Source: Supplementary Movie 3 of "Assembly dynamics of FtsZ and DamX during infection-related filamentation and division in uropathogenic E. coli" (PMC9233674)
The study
The authors infect cultured human bladder epithelial cells with the uropathogenic E. coli strain UTI89, then expose them to flowing human urine for about 20 h. Bacteria released from the bladder cells include rods and long filaments (defined as about 8 µm or longer). The authors collect them and study their growth and cell division machinery by light microscopy.

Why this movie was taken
It is part of the basic description of released filaments, before any division protein is examined. Bacteria were washed, resuspended in LB and placed on an LB-agarose pad at 37 °C. Right panel: bright field, with a printed clock from 0 to 140 min; 29 frames, so about 5 min apart. Left panel: fluorescence, unlabelled, probably cytoplasmic sfGFP made constitutively from a plasmid (the legend does not confirm this); it looks the same in the first and last frames, so may be a still image for reference. Both panels show the same field. Scale bar 20 µm.

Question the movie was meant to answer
What does each filament do over time on rich medium, and does this differ between filaments in the same field?

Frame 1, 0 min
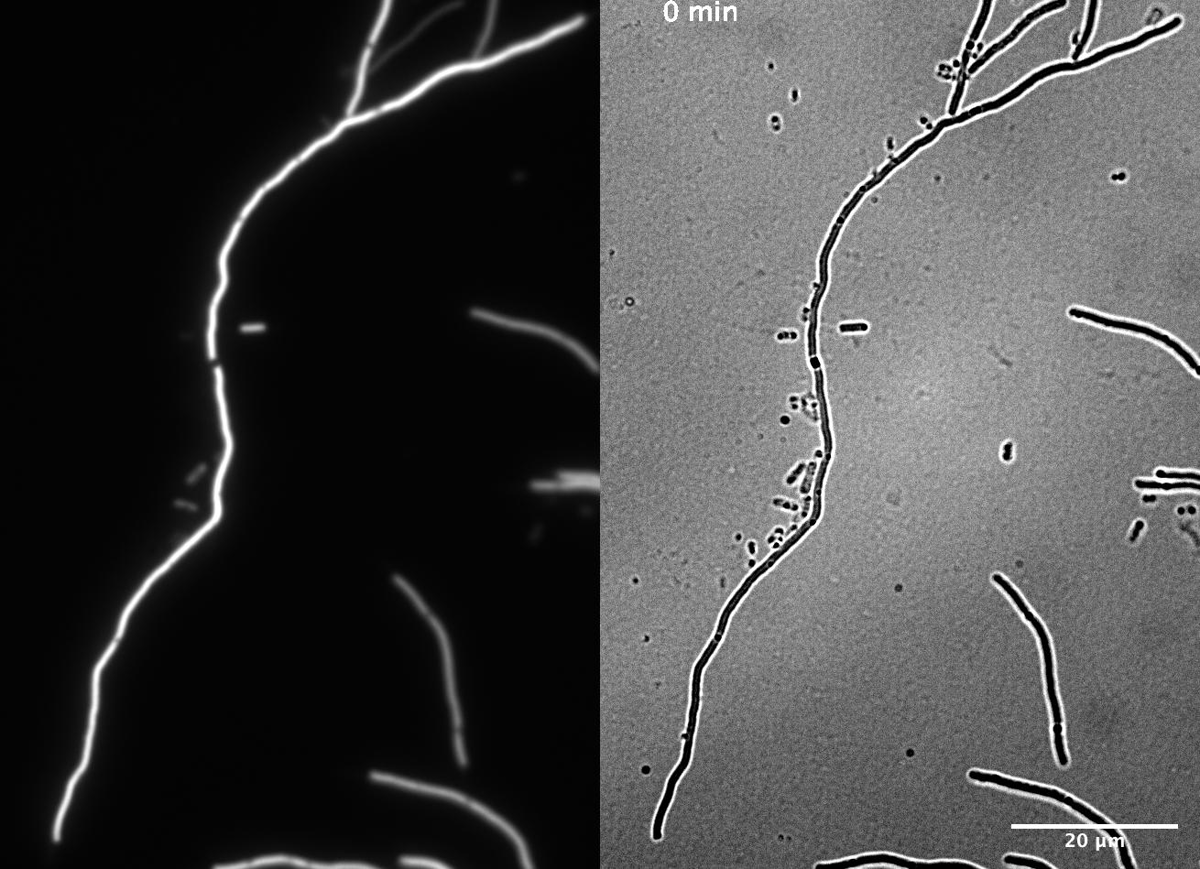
These are uropathogenic E. coli just released from infected bladder cells. A rod inserts new wall along its sides, copies and segregates its chromosomes, then assembles an FtsZ ring between them to build a septum. A filament has kept elongating while most of these divisions failed, so it probably carries many chromosome copies in one long cytoplasm. In other work, filaments can revert by dividing into rods. Warm LB now supplies rich nutrients, testing whether each filament elongates, divides, stalls or dies.

At time zero the population is strikingly mixed: a rod about 3 µm long lies near a filament of about 25 µm and a chain or filament of roughly 130 µm. The longest is probably not one cell. Its fluorescence, presumably cytoplasmic sfGFP, breaks midway where bright field shows a small dark body, suggesting separate cytoplasms of about 60 µm or more, although a local gap in the cytoplasm is possible. The 25 µm filament has a dim notch a few µm from one end, perhaps an early or stalled division site. Apparent branches are probably filaments lying against each other. Brightness varies between cells, likely through plasmid expression, and does not report viability. Growth cannot be judged from one frame.

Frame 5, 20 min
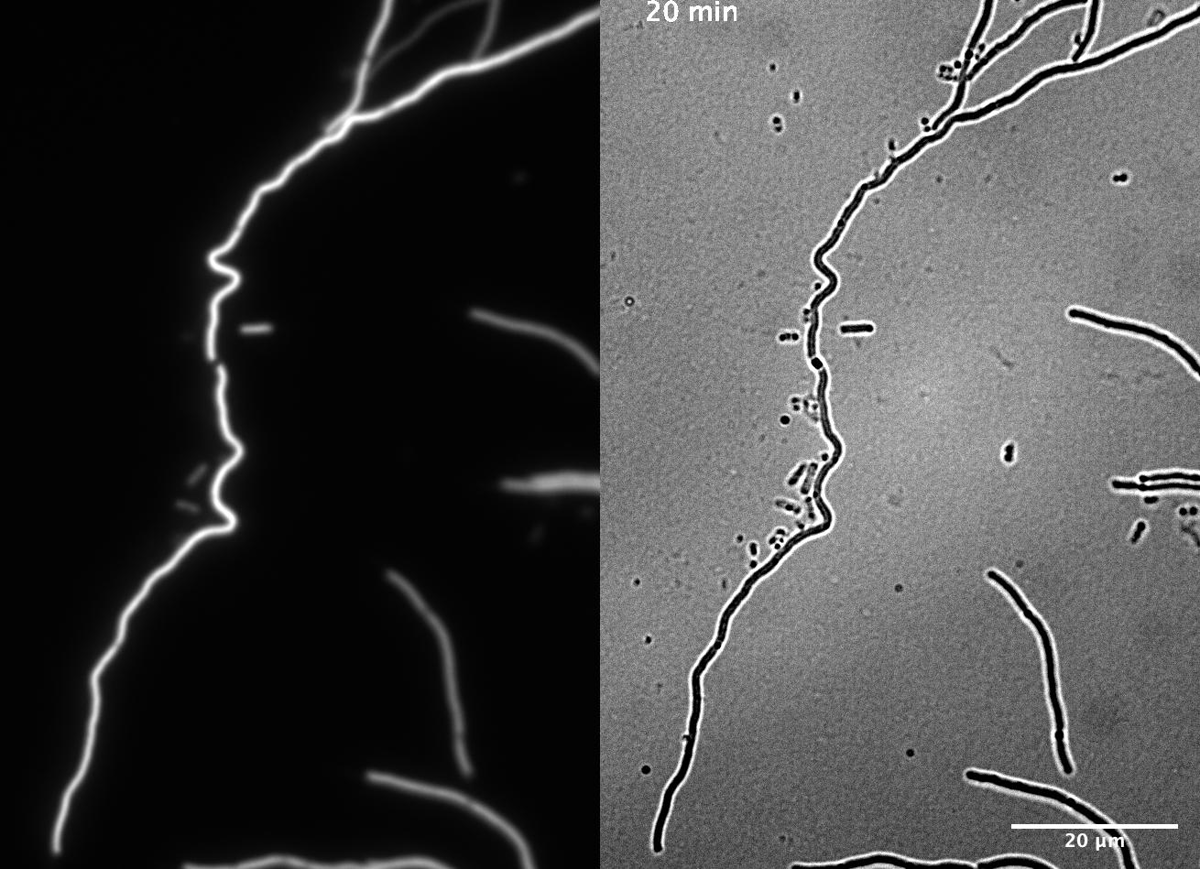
The bacteria have resumed or kept up elongation in LB, and no cell has visibly divided. The rod lengthens from about 3.2 to 3.7 µm, and the 25 µm filament gains roughly 2 µm, proportionally less. The longest filament or chain pushes both ends outward, but its middle also folds into bends that appear by 10 min and then sharpen. Wall inserted along the flanks adds length everywhere, so the middle must shove long stretches of cell across the agarose; friction or adhesion probably resists this, and compression buckles the filament where it was already curved.

The midway fluorescence gap persists without widening clearly, consistent with separate cytoplasms. One apparent branch tip now slides past its contact point, supporting separate filaments lying together. The 25 µm filament's notch has not separated. Two dim rods beside the long filament do not lengthen, so they may be dormant, damaged or dead. The fluorescence follows the buckling, so it is a time series, not a still reference.

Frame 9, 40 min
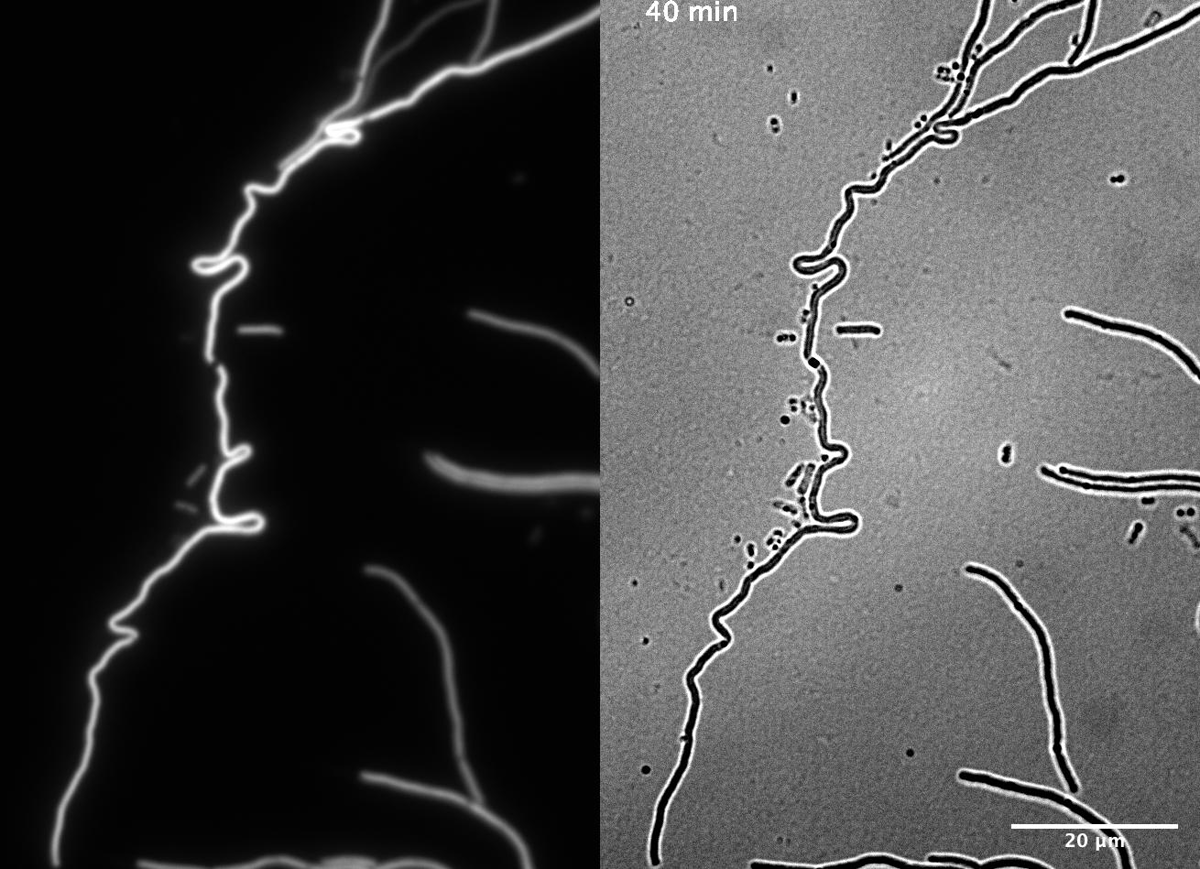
The filaments keep elongating without completing a visible division, and in the longest chain most of the new length now goes into folds. Its visible outer end advances less than 2 µm, while the early bends tighten into hairpins and new folds appear along both arms from about 30 min. Wall insertion is probably spread along the whole cell, with drag on the agarose building compression faster than the ends can slide. The folded wall stays intact, and the midway gap persists, so both sides of it are growing.

The rod reaches about 5 µm, a gain near 40%. The 25 µm filament, now about 32 µm, gains nearly 20%, faster than before but still behind. It kinks near its notch, perhaps a hinge at an incomplete septum, or just bending. Two side-by-side filaments advance their tips about 9 µm. Two more at the field edge meet end to end by 20-25 min and then slide past each other, while the filament above the side-by-side pair barely moves its visible end, though it may grow out of view. The free tip sliding along the long chain confirms a separate filament. The dim rods remain inert.

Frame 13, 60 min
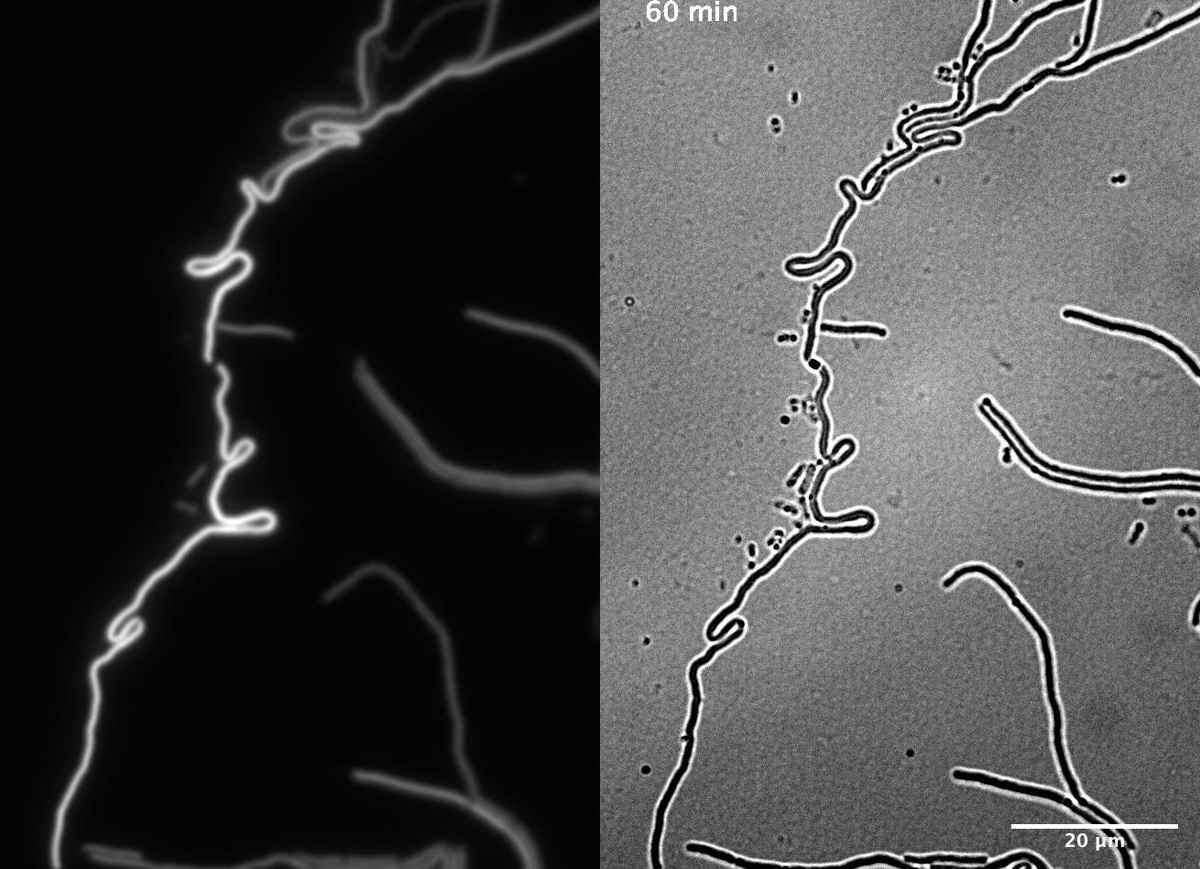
The first division has now been completed, in one of the two filaments at the field edge: by 45 min it releases an end segment about 7 µm long, which reaches roughly 10 µm by 60 min. A septum there has succeeded while the other filaments followed here still turn nutrients mainly into length. The rod grows fast in proportion, from about 5 to roughly 8 µm. It has more than doubled its starting length with no visible separation, so it is reaching the study's filament threshold; its division is probably delayed or incomplete, though bright field could miss a septum.

The separate filament along the long chain supports compression buckling. By about 45 min its tip lodges against a bend in the chain and stops, and its new length then feeds a widening loop behind the blocked tip. The paired filaments have freer ends and advance together by about 10 µm. The 25 µm filament is now about 43 µm, with its free end curling over and its other end sliding along a neighbour.

The chain's hairpins lengthen around an unchanged midway gap, but their growth levels off by about 60 min. Several growing filaments dim, consistent with reporter dilution, although bleaching or focus could contribute. The two dim rods stay inert.

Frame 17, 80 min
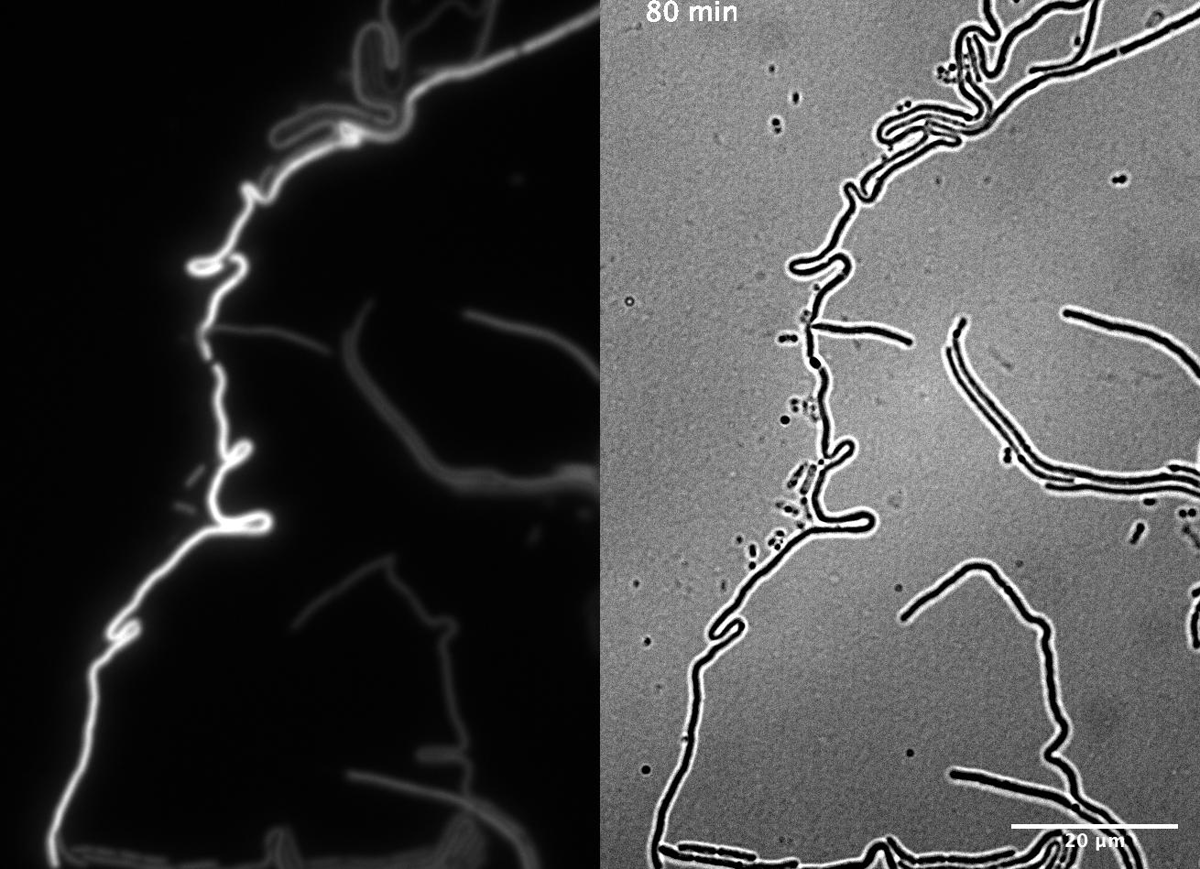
The filaments' fates now diverge: the long chain has stopped growing and begins to shrink, while its neighbours elongate and divide. Its folds hold their length until 75 min, then shorten by a few percent by 80 min as the cells become thinner and denser. Gaps open in the cytoplasm of both arms, beyond the old midway gap. This pattern suggests turgor loss with local retraction of the cytoplasm, although late septa could also make gaps. The chain's apparent brightening is not biological evidence, since the inert rods brighten with it; growing cells dim against both, as dilution of the reporter predicts. Nutrient shortage is unlikely, since the rod touching the chain grows from about 8 to 13 µm without visible separation.

Division spreads to more filaments. At the field edge, one releases an end segment of about 6 µm by 65 min, and the first released segment constricts again near its middle. One of the paired filaments, continuous at 70 min, shows two new ends sliding past each other by 75 min, while the pair's leading tip advances about 10 µm. The original 25 µm filament extends its free end and buckles near its other end. The separate filament's loops enlarge, probably pushing the stalled chain's upper arm into a bend. Fluorescence runs about 10 min ahead of bright field, so small mismatches are not events.

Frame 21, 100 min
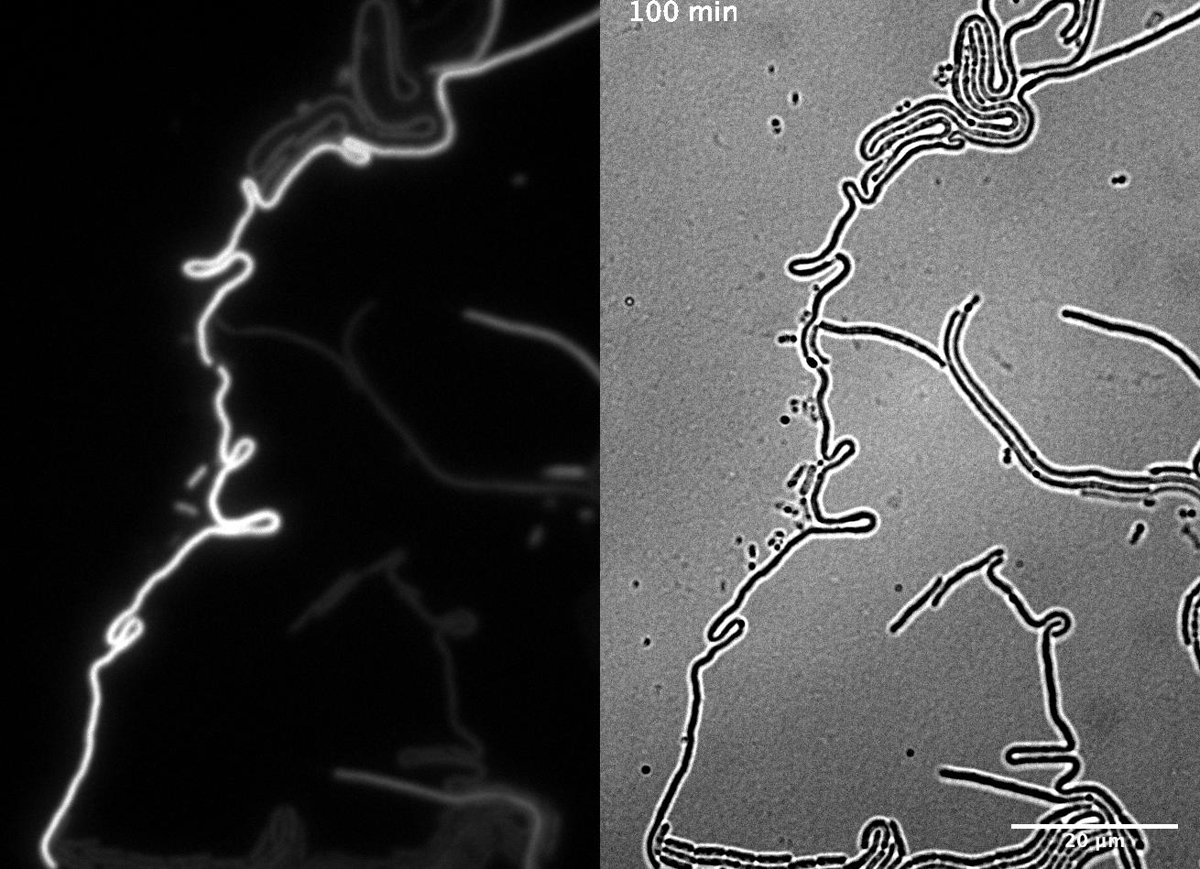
The original 25 µm filament begins to revert, with several septa succeeding in quick succession. Its free-end segment has separated by 90 min and reaches about 8 µm by 100 min, sliding past its neighbour. The sharp apex is a second division site, where two poles part from about 90 min and are clearly separate by 100 min. The first loop behind the apex, still continuous at 95 min, shows two overlapping ends at 100 min. The hairpin nearer the other end still looks undivided. Bends and breaks coincide at the apex and loop, so growth probably levers new poles apart there.

The rod finally divides too: by 100 min it sheds a daughter of about 6 µm at the end touching the chain, leaving a cell of roughly 16 µm that has met the paired filaments. The separate filament's blocked tip has also detached by 90 min. One daughter of the divided paired filament turns pale by 95 min, most likely through lysis.

The chain's earlier cytoplasmic gaps close again by about 100 min without leaving separated ends, so they were probably temporary retractions rather than septa. The separate filament packs into tight coils that shove the chain's upper arm outward. Growing cells keep dimming relative to the chain and the inert rods, supporting reporter dilution.

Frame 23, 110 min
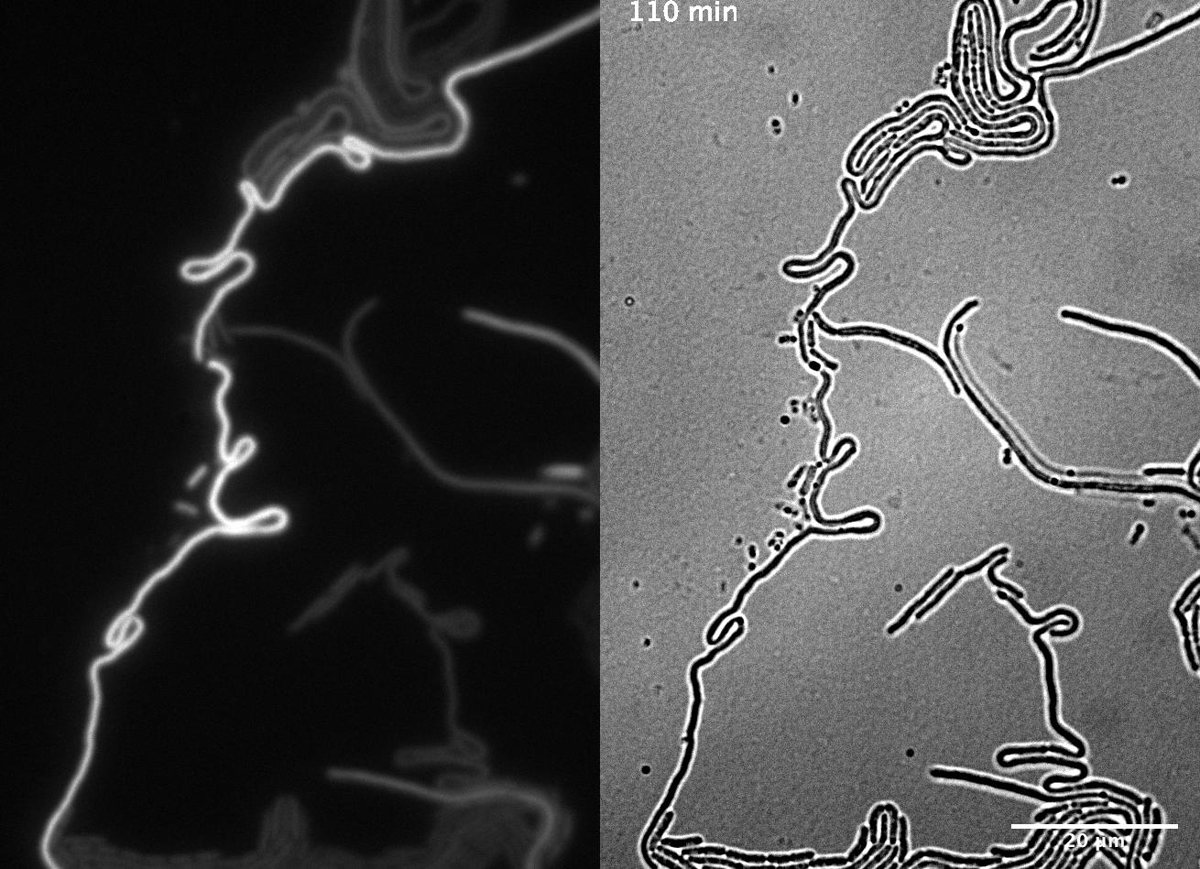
Division keeps spreading along the original 25 µm filament. Its first released segment and the adjoining cell overlap more as they elongate. A further pair of ends appears by 105 min in the arm between the apex and the first loop, where a notch had been visible, and they slide past each other. With the breaks at the apex and in the loop already open, this end of the filament is becoming a row of shorter cells.

The former rod's daughter has itself divided by 110 min, and the parent constricts again near its root. The short cells beside the chain are therefore the rod's own progeny rather than neighbours growing in. The parent's free tip meanwhile pushes along the paired filaments, and it spans about 20 µm. Crowding at the root probably shoves the chain's upper end aside, and the ends at the midway gap become offset, strengthening the case for separate cells.

One paired filament turns pale along its whole visible body between 105 and 110 min, and the dense spots along it are displaced by several µm. A body that collapses within 5 min beside a dark, sharply focused neighbour fits lysis better than loss of focus. The chain's folds lengthen slightly as its cells turn less dense, so it may be regaining volume, while the coils keep displacing its upper arm.

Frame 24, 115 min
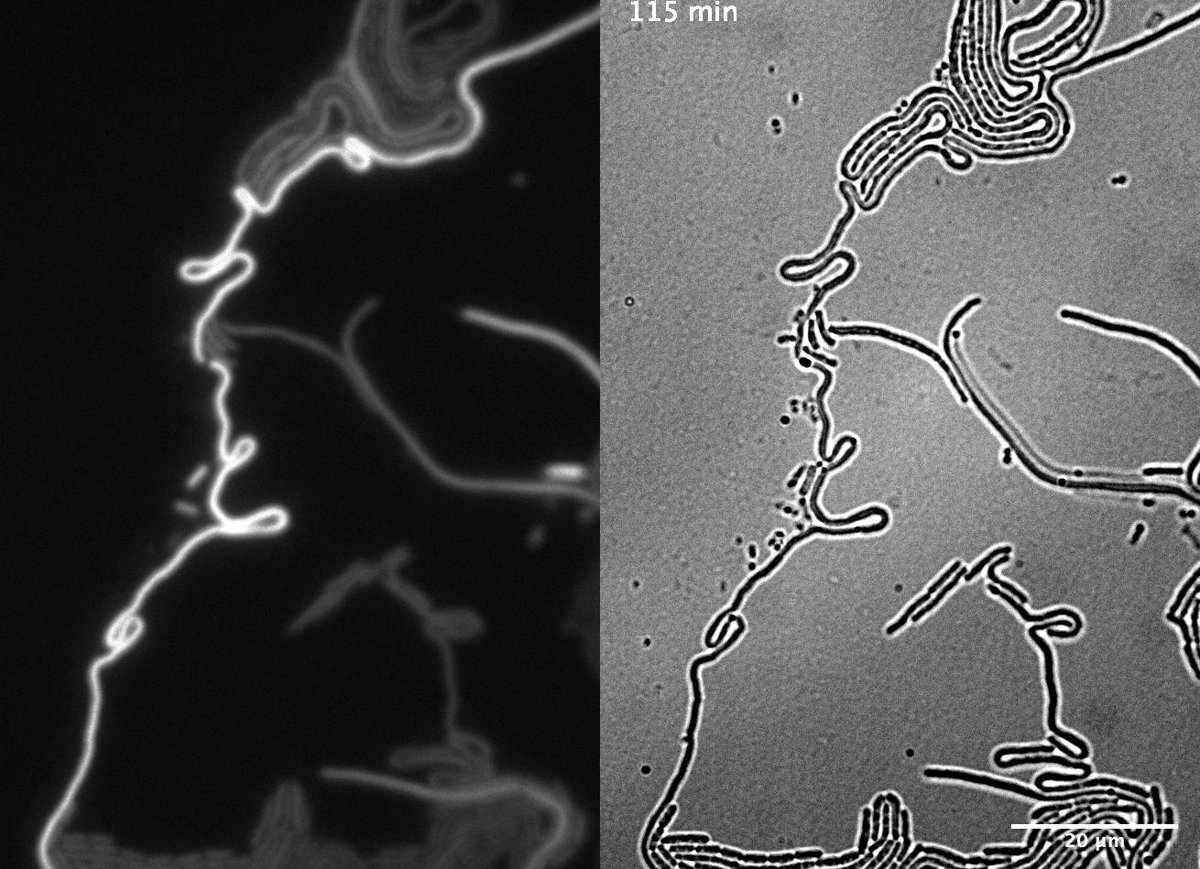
Division reaches both ends of the original 25 µm filament. It completes another septum on the free-end side of its apex: the arm there, continuous at 110 min, now has two offset ends sliding past each other. New ends also cross inside the hairpin near its other end, which looked undivided until now. The straight stretch between this hairpin and the first loop remains continuous, so septation is probably succeeding site by site rather than along the whole cell at once.

The former rod's constriction near its root has opened, so its end now lies beside three short, equally dim daughters that fan out beside the chain. Its free tip gains only about 1 µm along the paired filaments.

The pale filament has no distinct fluorescent track beside its bright neighbour and holds only small dark remnants, which favours lysis with loss of cytoplasm over defocus. The long chain's folds widen a little in its lower half, consistent with cells regaining volume or a brief return of growth, while the growing coils push its upper arm outward by roughly 2 µm.

